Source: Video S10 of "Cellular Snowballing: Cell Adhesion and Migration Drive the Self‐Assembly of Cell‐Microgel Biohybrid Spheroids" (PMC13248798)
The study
The authors mix adherent mammalian cells, mainly NIH/3T3 mouse fibroblasts, with gelatin methacryloyl (GelMA) hydrogel microparticles (microgels) of three sizes, and study whether and how the two form aggregates, on flat dishes or in low-attachment U-bottom 96-well plates.

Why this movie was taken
It is the control without cells for the U-bottom well series. Only medium GelMA microgels (mean diameter about 76 µm) are in the well; no cells were added. The view is a single greyscale panel, apparently brightfield, with no fluorescent marker visible. The methods give an Incucyte S3 live-cell imager, 4x objective, one image every 30 min for 5 days, and daily medium changes for these cultures. The printed clock runs from 0d00h00m to 5d00h30m. Scale bar 1 mm (bottom right); the white bar above the clock is almost absent in the first frame and long in the last, so it is probably a progress bar, not a scale.

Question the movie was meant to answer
What, if anything, happens to the position and arrangement of microgels kept in a U-bottom well without cells over about five days?

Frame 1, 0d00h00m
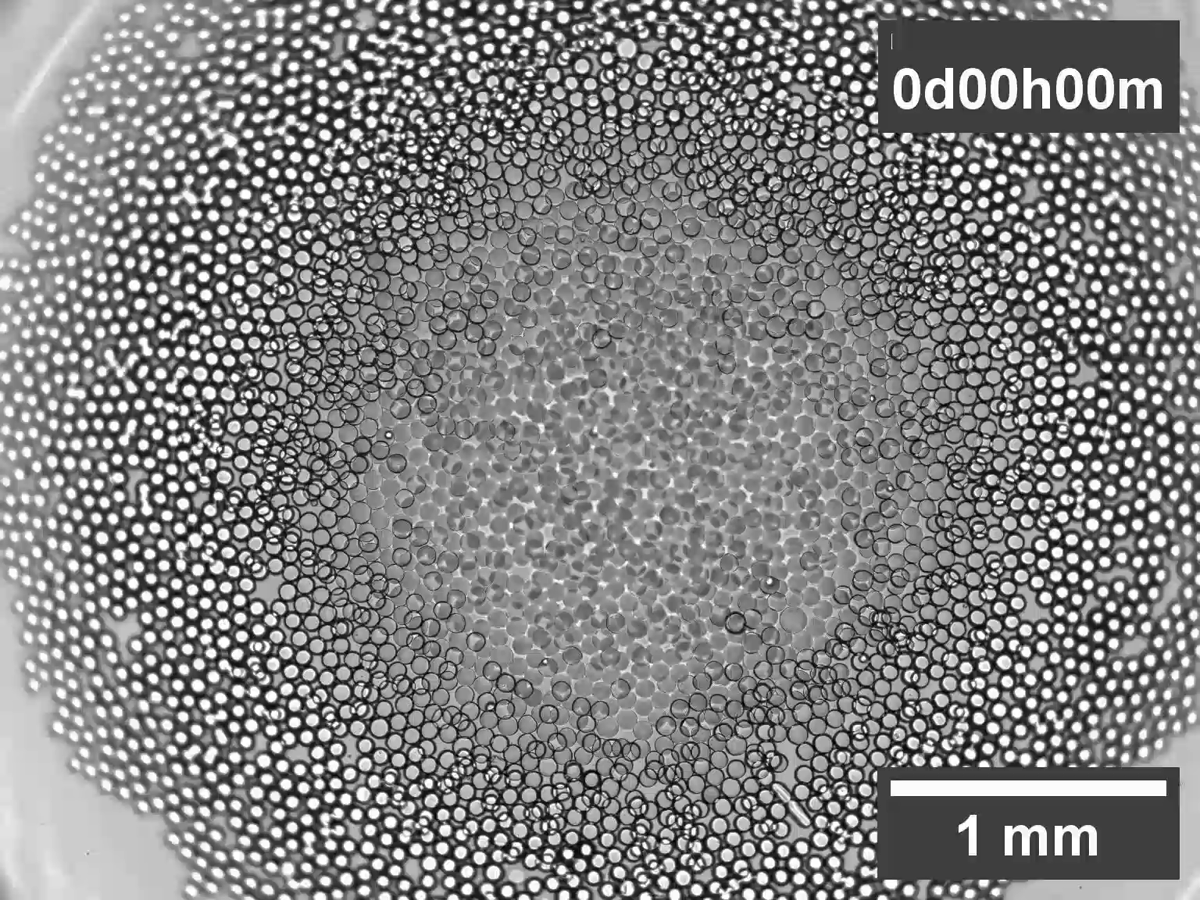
The system is a bed of soft, lifeless hydrogel spheres settled in a non-adhesive bowl. GelMA is gelatin carrying crosslinkable methacryloyl groups, and it generally keeps gelatin's integrin-binding and protease-sensitive sequences. Fibroblasts can therefore grip such material, and when present they could bridge neighbouring microgels and pull them together through actomyosin contraction. Here nothing can grip or pull. The microgels are left with gravity along the curved wall, contact and friction with each other and the plastic, any swelling or slow degradation of the gel, and disturbance from flow or daily medium changes. The control asks whether these passive forces alone can gather or compact the bed.

At the start the microgels are dispersed as individual, round, fairly uniform spheres lining the bowl in a sheet more than 4 mm wide. They overlap at the bottom, where some have stacked, and lie mostly as a single layer on the slopes, with patches of overlap, small vacancies and a ragged outer margin. The shift from grey discs to dark-rimmed spheres with bright centres most likely reflects height on the wall and lensing out of focus, not different materials. Gravity has evidently not drawn them all to the bottom, probably because the slope is shallow and packed neighbours support one another.

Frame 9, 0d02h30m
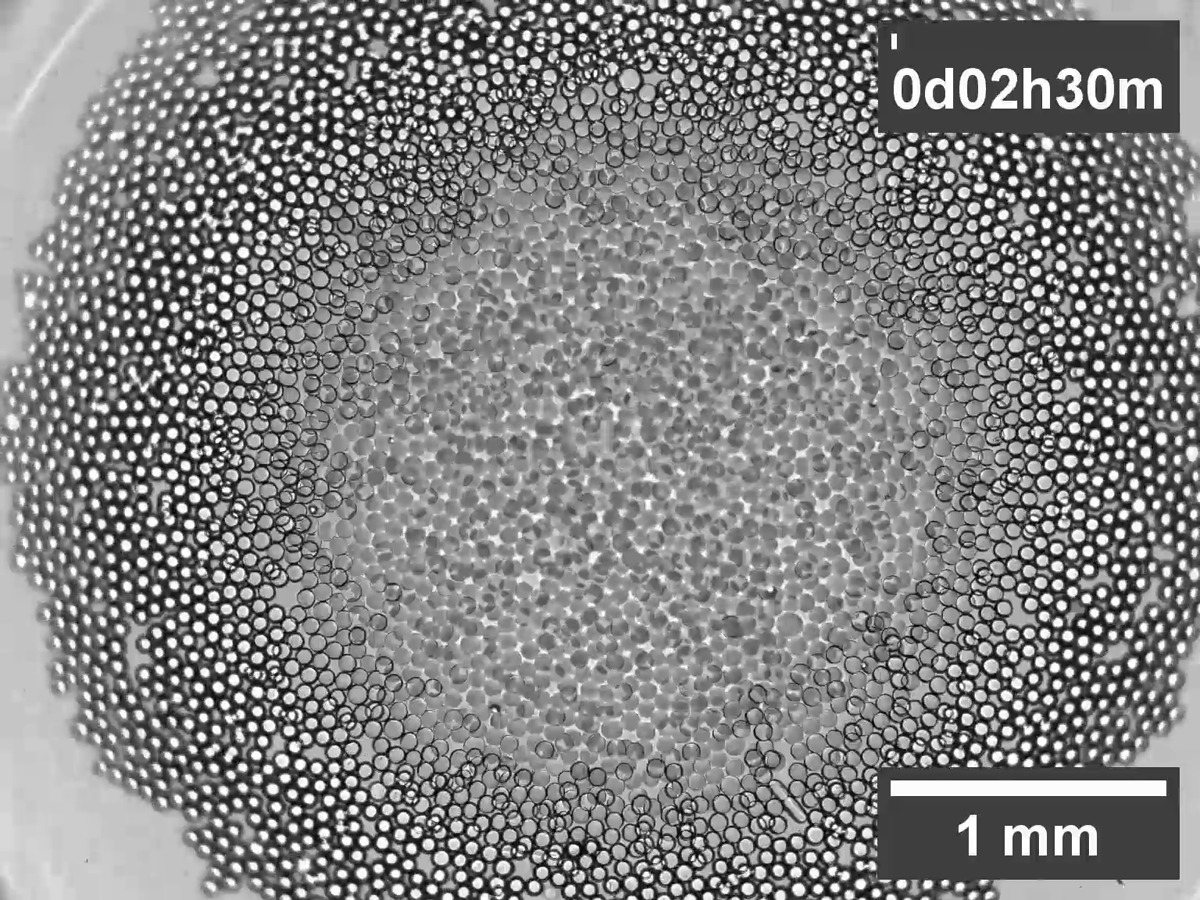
The gel spheres themselves appear to shrink, and the whole bed contracts with them, without any cells. Neighbouring spheres come about 4% closer together everywhere, and their outlines become smaller by a similar amount, roughly 5%. All four margins move inward relative to the plastic, by about 40 to 90 µm, or half to one and a half sphere diameters. About four fifths of this happens in the first half hour, and it is essentially over by 1 h.

The contraction is nearly uniform: spheres keep their neighbours, and recognisable vacancies become slightly smaller without filling. Sliding downhill should pile spheres toward the bottom and close those gaps, so gel deswelling explains the pattern better, although some gravity settling may add to it. The gel was probably adjusting to warm culture medium. In other work GelMA's water-filled mesh tightens as salt rises (PMC8161260). A focus change could exaggerate the change in outlines, but not the closer spacing.

The grey zone of overlapping spheres looks wider, probably because focus changed, since no matching inflow is seen. From 1 h to 2.5 h the arrangement hardly changes. The spheres stay separate and round, so this early movement is passive.

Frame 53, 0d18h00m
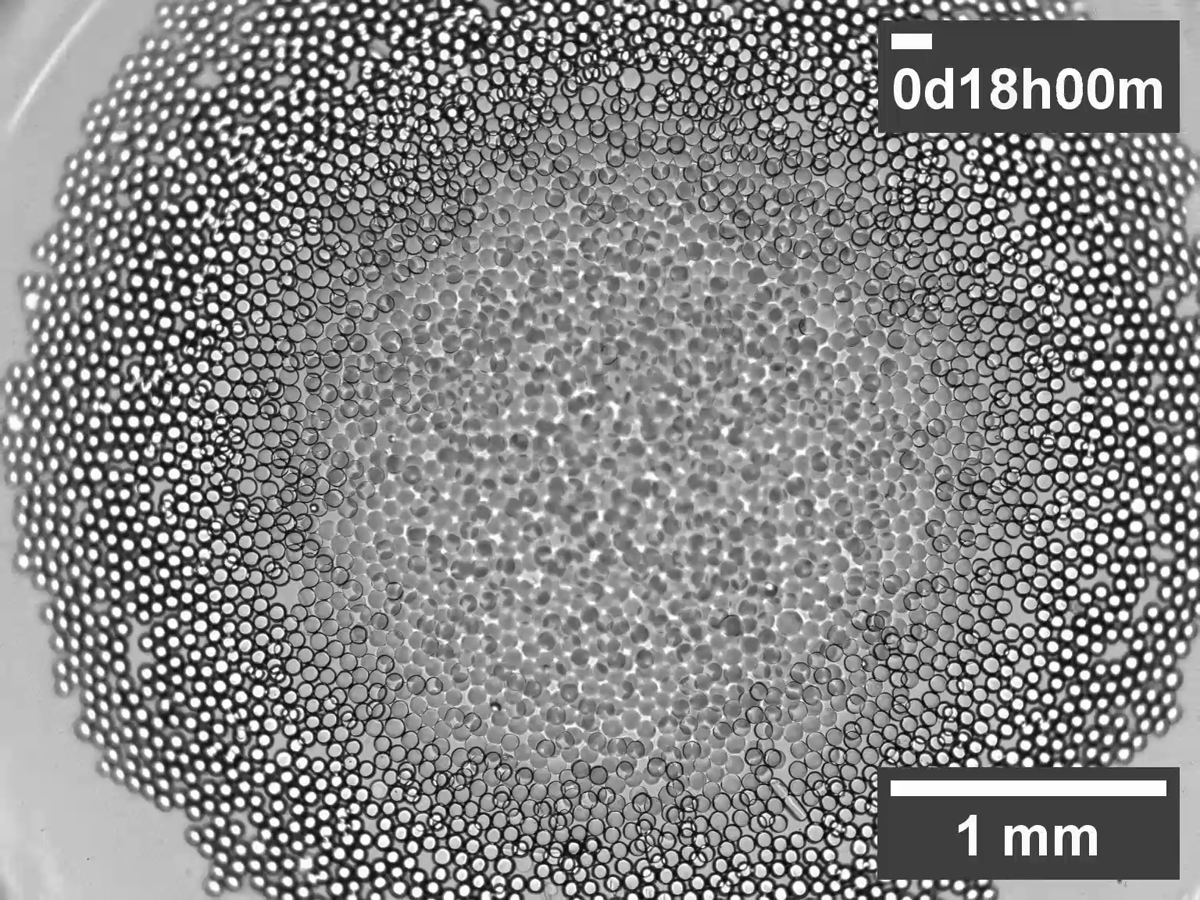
The microgel bed has jammed and stays essentially static for the next 15.5 hours. Its outer margin holds its place against the well wall, and the same vacancies persist on both slopes. Individual landmarks, such as the unusually large spheres, keep their neighbours. Slight shifts in the grey centre are no larger than small changes in focus or registration would produce, so they do not show further gathering.

The microgels probably rest at mechanical equilibrium: contact and friction balance their small buoyant weight, and spheres of about 76 µm are too large for thermal motion to rearrange. They also stay round, separate and similar in size, with no visible swelling, erosion or fusion. Unmodified gelatin melts near body temperature, so this stability fits a covalently crosslinked network with no cells releasing proteases.

In other systems, fibroblasts attach, spread and begin to contract soft matrices within such a period. Here, gravity and time alone produce no comparable compaction.

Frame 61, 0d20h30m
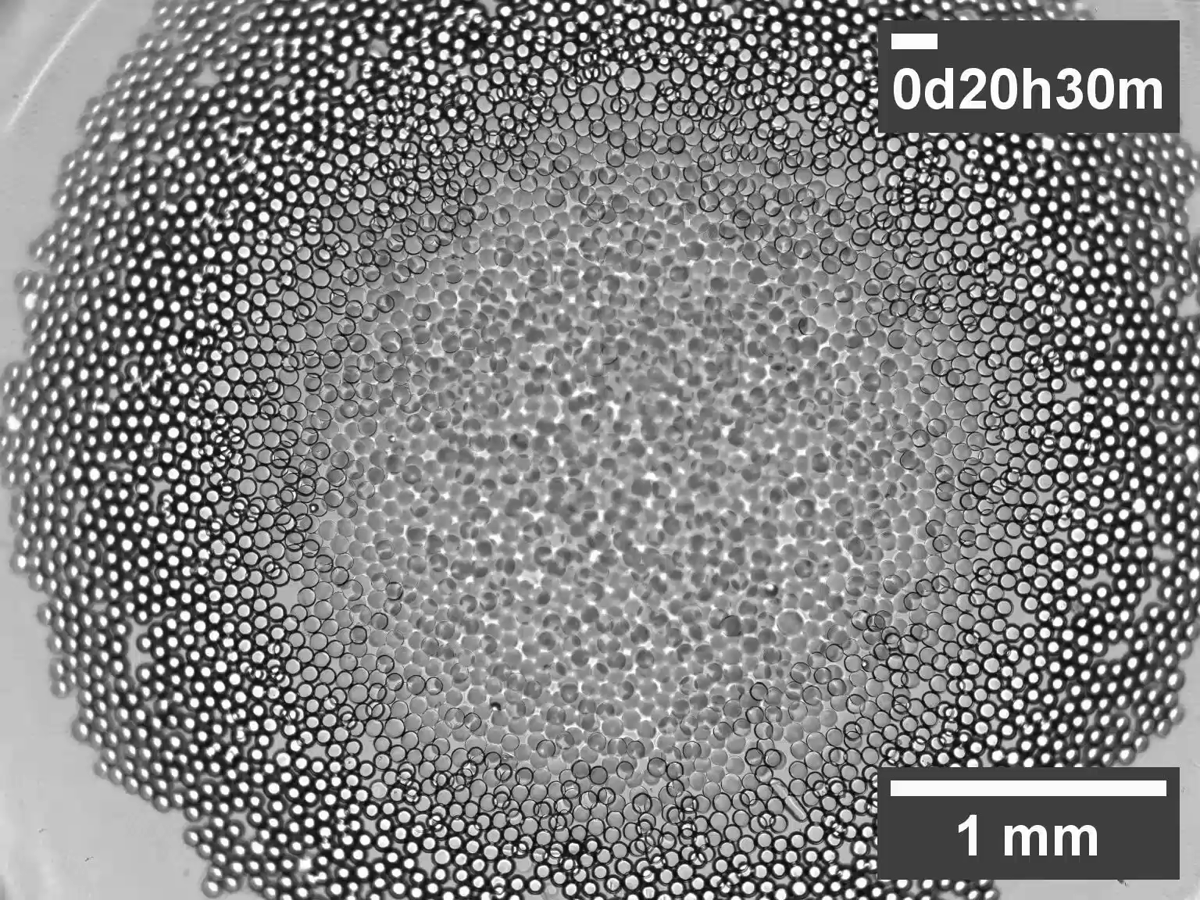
The microgel bed stays jammed, and no rearrangement is visible in these 2.5 hours. The outer margin, the vacancies on the left slope and the unusually large spheres near the bottom all keep their places and neighbours.

What changes is how the microgels on the slopes refract light. Between 19h00 and 19h30 their bright centres abruptly become smaller, dimmer and off-centre, mostly near the rim, and they stay that way. The spheres have not moved or visibly changed size, so this is unlikely to be swelling or erosion of the gel, which should be gradual and also affect the bottom. A changed liquid surface bending the illumination is more likely, possibly after the first daily medium change, though the frames do not show one.

If medium was exchanged, the flow was too gentle to dislodge the packing. Friction and contact would then hold the bed against handling as well as gravity, with no cells binding the spheres together.

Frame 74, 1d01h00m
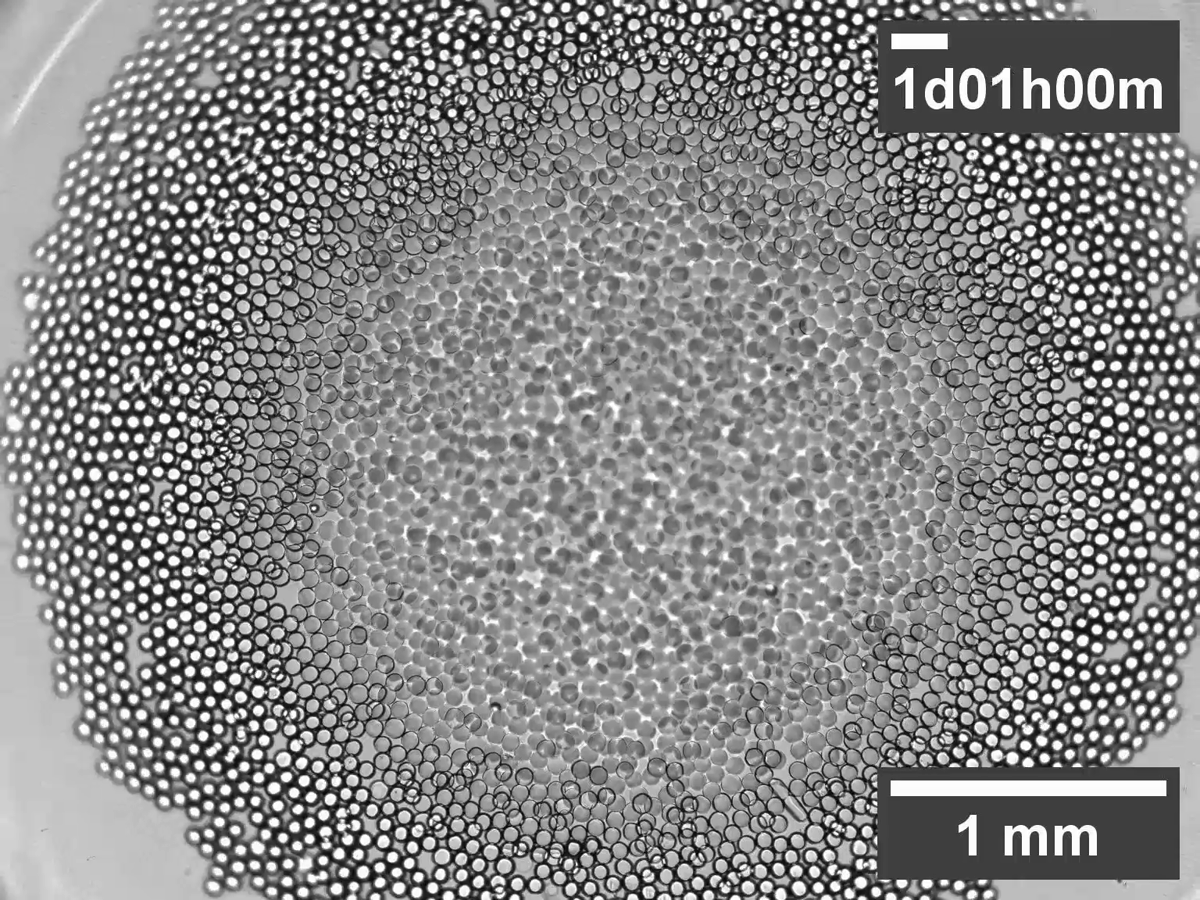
The microgel bed remains jammed through the end of the first day. Its outer margin, the vacancies on both slopes and the unusually large spheres keep their places and neighbours, and overlapping spheres at the edge of the bottom zone stay overlapped in the same pairs. The spheres remain round, separate and similar in size, so there is still no sign of compaction, swelling or erosion without cells.

The bright centres of the slope microgels do not stay small, as the last note said: they enlarge by 21h00 to 22h30, shrink again around 23h30 to 1d00h00m, and are large once more at 1d01h00m. Gel swelling or breakdown would hardly reverse this way while every sphere keeps its position, so small differences in focus or illumination between scans are the likelier cause. This also weakens my suggestion of a medium change near 19h30, so the bed's resistance to such handling remains untested here.

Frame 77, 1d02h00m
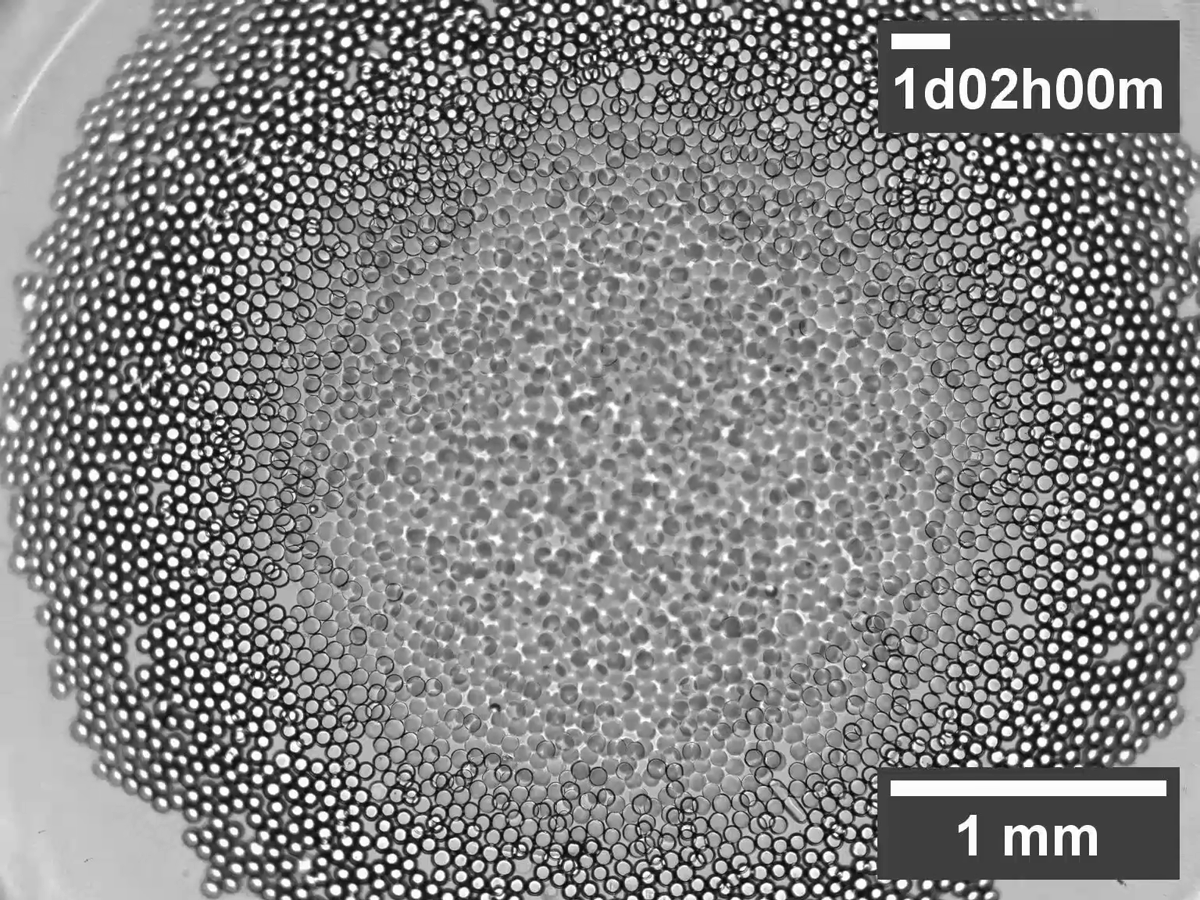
The microgel bed stays jammed for another hour, with no visible passive gathering. Its outer margin does not retreat, the vacancies on both slopes stay open, and overlapping spheres at the edge of the bottom zone keep the same partners. Gravity has probably done all the work that contact and friction allow, and without cells nothing supplies the extra force needed to slide spheres past one another or draw them together.

The microgels near the rim again show smaller, off-centre bright spots, already clearly at 1d01h30m and little different by 1d02h00m, while those at the bottom look much the same. Because this repeats an earlier, reversible change in a single scan and no sphere moves or visibly changes size, it most likely reflects how light reaches or is focused on the slopes, rather than gel swelling or degradation.

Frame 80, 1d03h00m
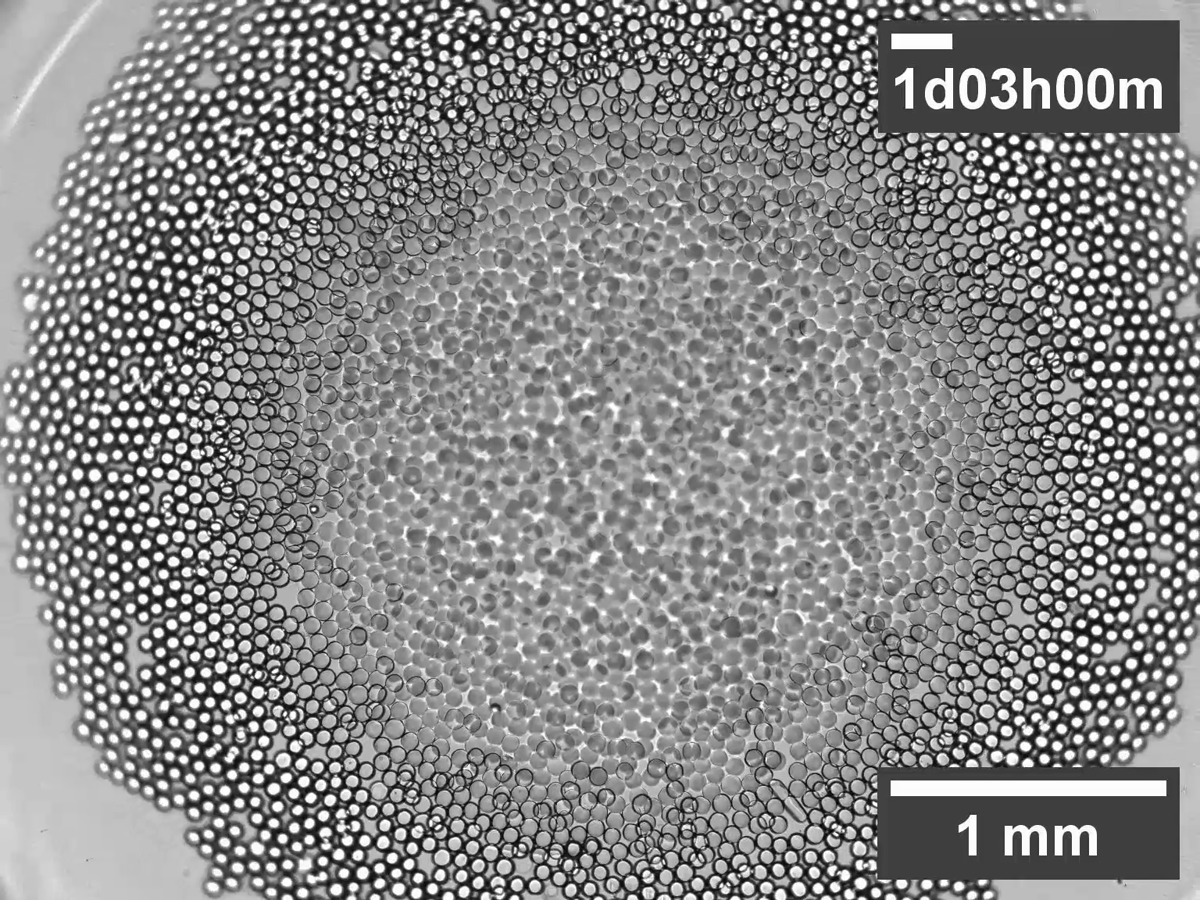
The microgel bed stays jammed for this further hour, with no sign of passive gathering. On the right slope, overlapping spheres keep the same partners and the small vacancies between them stay open, while the outer margin holds its place. Contact and friction therefore still appear to balance gravity. Without cells to grip and pull on the spheres, nothing visibly tightens the packing.

The bright centres of the slope microgels are still small at 1d02h30m, then become large and rounder by 1d03h00m, with no sphere visibly moving or changing its outer diameter. This second recovery strengthens the view that the change comes from focus or illumination. Swelling or degradation of the crosslinked gelatin would not be expected to switch back and forth within half an hour and spare the spheres at the bottom.

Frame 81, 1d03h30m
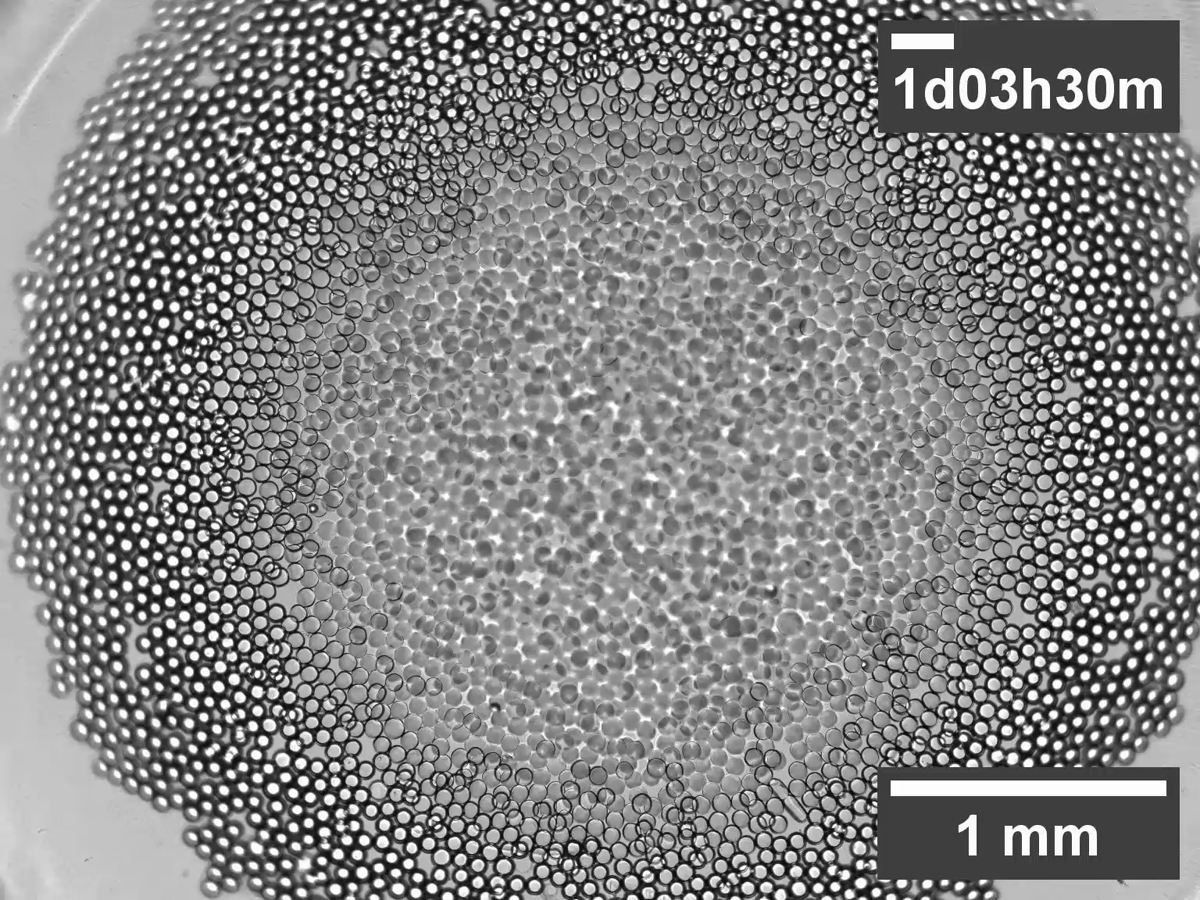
The microgel bed stays jammed for another half hour, with no passive gathering. On the right slope, the small vacancies remain open, the largest spheres keep the same neighbours, and overlapping spheres at the edge of the bottom zone stay paired as before. Contact and friction probably still balance gravity, and with no cells to bridge and pull the spheres together, the packing does not tighten.

The rim microgels again show small, off-centre bright spots, a third reversal that leaves their positions and spacing unchanged and the bottom spheres looking much the same. It is probably a change in illumination or focus, not a response of the gel: swelling or loss of crosslinked gelatin large enough to alter these spheres should also shift their contacts with neighbours.

